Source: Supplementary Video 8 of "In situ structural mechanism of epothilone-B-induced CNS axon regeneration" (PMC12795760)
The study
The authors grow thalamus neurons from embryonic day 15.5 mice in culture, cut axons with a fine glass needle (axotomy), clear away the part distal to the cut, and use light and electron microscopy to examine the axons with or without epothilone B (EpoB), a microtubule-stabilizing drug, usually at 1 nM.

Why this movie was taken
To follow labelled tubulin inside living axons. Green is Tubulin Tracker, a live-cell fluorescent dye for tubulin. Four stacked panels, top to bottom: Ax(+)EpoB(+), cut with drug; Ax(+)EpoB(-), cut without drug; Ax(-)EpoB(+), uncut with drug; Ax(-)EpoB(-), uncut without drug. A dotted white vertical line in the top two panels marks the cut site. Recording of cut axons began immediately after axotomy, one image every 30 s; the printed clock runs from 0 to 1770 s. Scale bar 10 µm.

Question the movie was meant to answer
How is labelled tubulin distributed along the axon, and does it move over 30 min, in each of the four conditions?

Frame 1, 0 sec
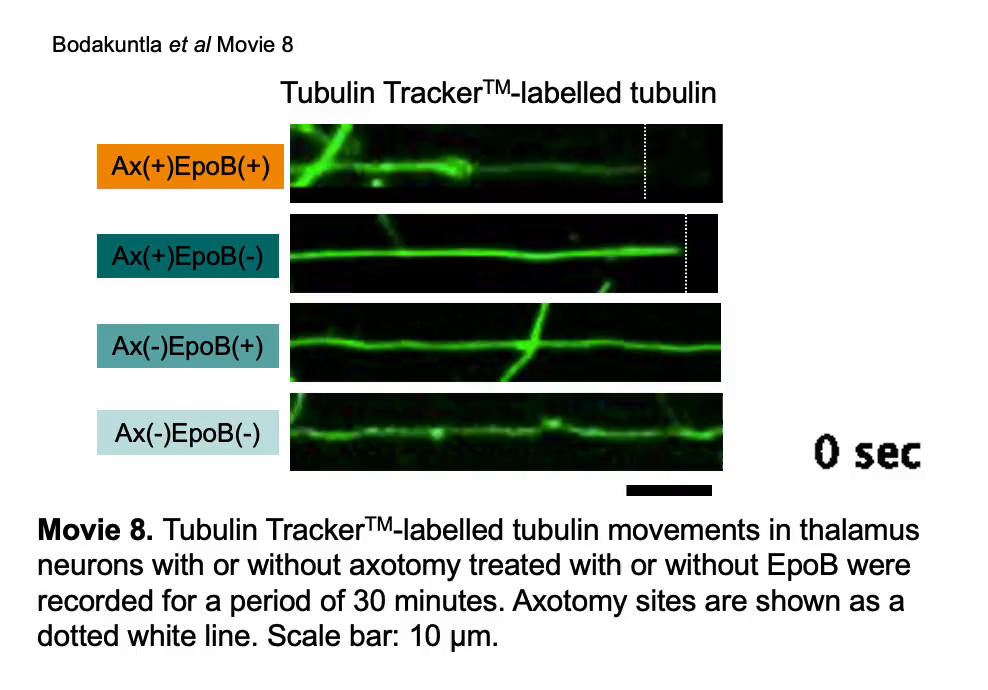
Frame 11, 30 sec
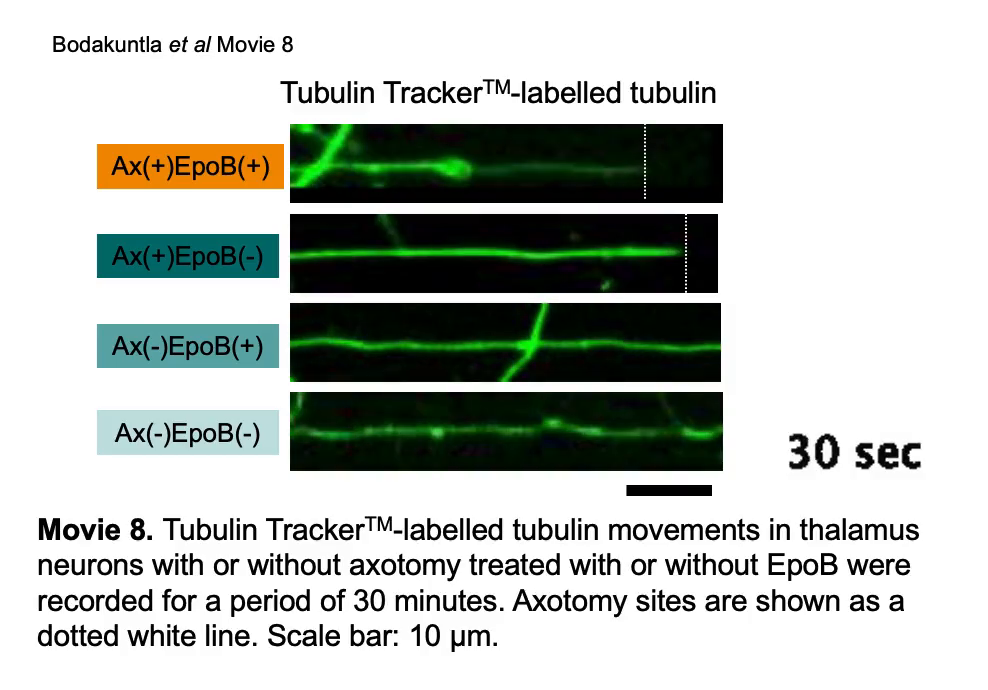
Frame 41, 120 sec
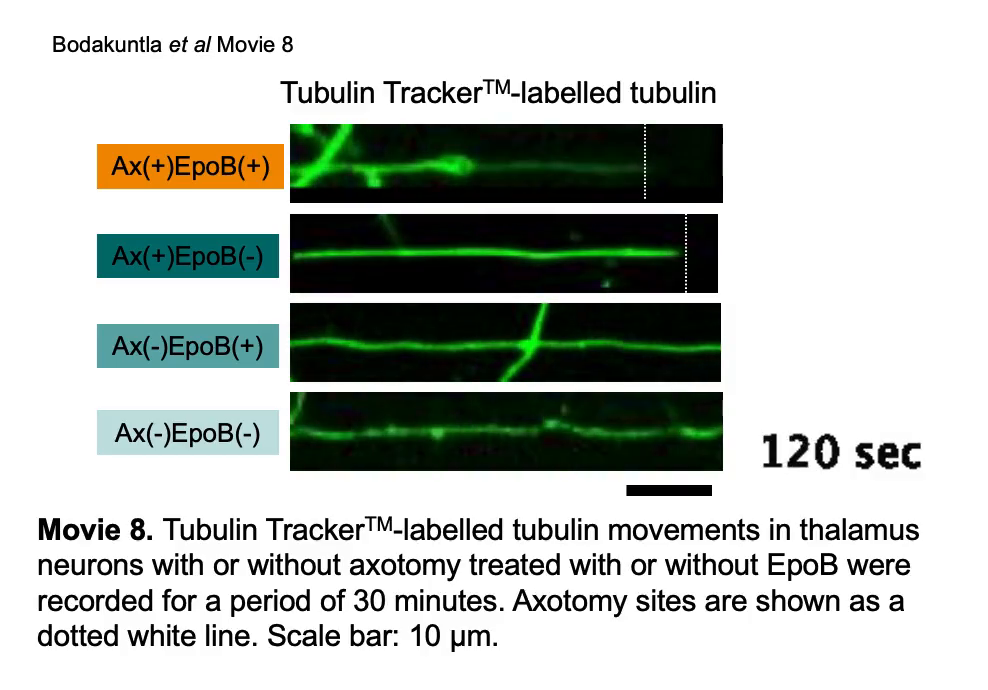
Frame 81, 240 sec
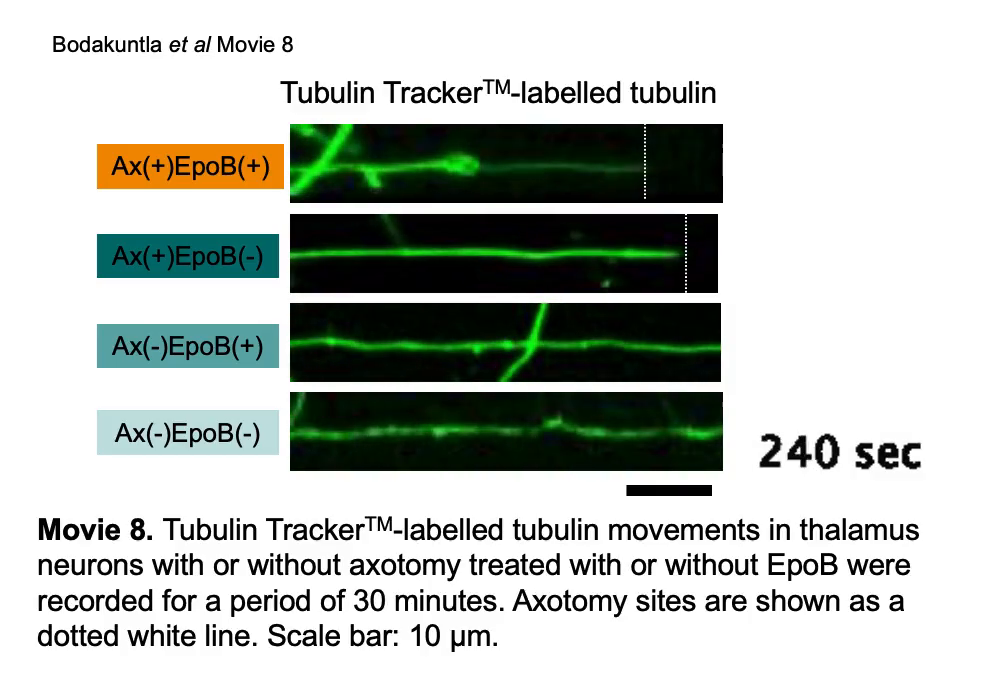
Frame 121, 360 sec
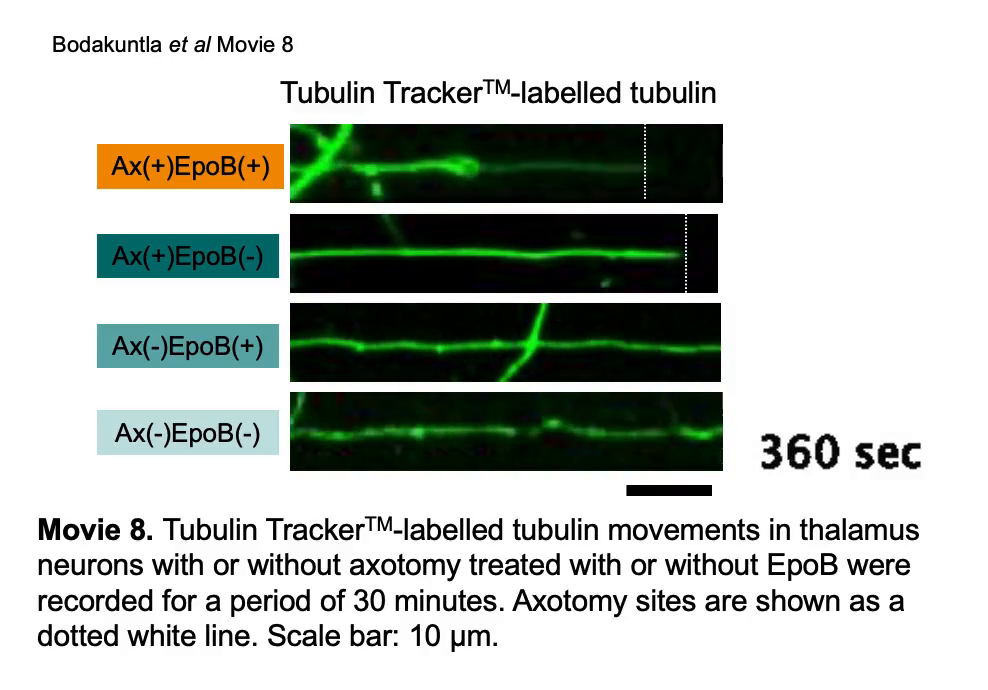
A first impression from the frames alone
The stabilised axon is the one whose strong tubulin label already stops 20 µm short of the cut. Seen: at 0 s the cut EpoB axon already has a bulb about 20 µm from the wound with only a weak strand beyond, while the untreated cut axon is strongly labelled almost to its tip and stays so for about 20 min. Established: the drug stabilises microtubules, and stabilisers have been reported to reduce retraction-bulb formation, so this is the reverse of the simple expectation. Inference: either polymer was lost or withdrawn over 20 µm within the unrecorded moments around the cut, or the bulb and thin strand existed before the cut, or the two axons were cut at different distances from a growth cone or started recording at different delays. An early, limited retreat to a stable front may differ in kind from the late, progressive loss without drug.

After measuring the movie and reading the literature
Bright tubulin stops short of the cut
In the single drug-treated cut axon shown, strong tubulin label ends in a swelling 20 µm before the cut, while the dim fibre beyond it carries bright tubulin spots and its tip passes the cut; one axon per condition and no image from before the cut mean that this cannot be put down to the drug.

A cut axon tends to lose microtubules near the wound, and a stabilising drug should lessen that. The first reader saw the reverse at time zero. The deciding tests, a pre-cut image, a membrane channel and several axons per condition, do not exist here: there is one axon per condition.

The observation is correct. With drug, the bright edge lies 20.8 µm from the cut at 0 s and 19.9 µm at 1770 s, and the strand beyond has about a third of the shaft brightness. Without drug, label stays within 1.3 µm of the line for 22 min and then falls back about 6 µm. Fig. 4b prints the same axon with the same pattern.

The reading as an early limited retreat of a stabilised axon is not supported. Nothing retreats during the recording. The dim strand is evenly labelled over 16 µm. A bright spot lies at -12.7 and then -5.1 µm in consecutive images, about 0.25 µm/s if it is one particle; a second spot appears in only one image before the tip brightens. From 1380 s label passes the cut, reaching about 2.8 µm. So, in this one axon, the bulb is not the end of the living fibre; that microtubule tracks continue through the strand is inferred.

A drug cause is also unlikely on timing. The growth assay and cryo-EM protocol gave drug just after the cut; timing for this movie is not stated. The one SiR-tubulin example with drug is filled to its tip at 0 min. EB3 label comes near all three marked cuts at 10 min, although one axon fades over its last few µm.

I favour ordinary difference between two axons, at about 55%: this fibre was already dim beyond a swelling, branch, or overlying growth cone. Some evidence goes against this. The strand is not measurably narrower than the shaft. In a 0.1 nM axon a swelling with a thin fibre to the cut is present at 0 min, and the fibre is gone by 40 min, as if injury had made it. The paper reports bulbs despite drug and microtubules set back from the wound at 15 min, and in another culture GFP vanished before a laser cut at once. Rapid partial polymer loss before the drug acted therefore keeps about 27%. Late recording, with the strand as regrowth, fits 1 h images but not the wait of about 23 min.

The bulb with drug and the outward spots are already in the source paper; only the 20 µm distance is unremarked. Interest is low: the two cut panels are not a matched pair.

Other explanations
(1) Rapid, partial loss of polymer over about 20 µm at the cut, before the drug acted: about 27%. For: equal blurred width but a third of the label; paper reports a bulb despite EpoB and microtubules scarce near the wound at 15 min; GFP vanishes proximal to a laser cut at once (cytosol, not polymer); the 0.1 nM axon. Against: flat strand and fixed sharp step, no recovery of strand label in 30 min, punctum transport and tip advance on the strand, untreated axon lacks it (n = 1). (2) The true cut was at the bulb and the strand is regrowth, recording late: about 10%. For: Fig. 2a and Extended Data Fig. 1d show thick shaft then thin regrowth at 1 h. Against: Methods say immediate recording; line at strand tip; no advance for about 23 min. (3) Early limited retreat caused by EpoB: about 4%. For: the panel itself. Against: must act before 0 s, no movement seen, Fig. 1e. (4) Display or registration artefact: about 4%. Same step in Fig. 4b; compression may sharpen it.

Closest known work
PMC12795760 (source, opened): nearest; bulb despite EpoB, microtubules scarce near the wound, and puncta carried outward are all reported. Left as new: only the 20 µm distance in one axon and the fixed step. PMC5779230 (opened at passages): GFP disappears proximal to a laser cut at once, up to 1000 µm, bulb in 1-3 h; same: dim zone before the wound; differs: cytosolic label, no drug, refills. PMC5107872 (opened; no match for axotomy, retraction or bulb). Seen only as abstract openings: PMC5109185, PMC4892358. The classic retraction-bulb and Taxol study was not returned by a title search.

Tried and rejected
Retreat of the EpoB bulb: tracked, none; the same kind of tracking finds the 6 µm loss in the untreated axon. Depletion gradient along the strand: flat. Narrower strand: not found, 1.20 against 1.14 µm, against a simple calibre reading. Held frames: one image is held about 10 file frames, sampled once per clock step. A second parallel fibre under the bright segment: not resolvable. Early tip excursions of 0.7-0.9 µm (450-540 s) are within blur and were not counted as growth.

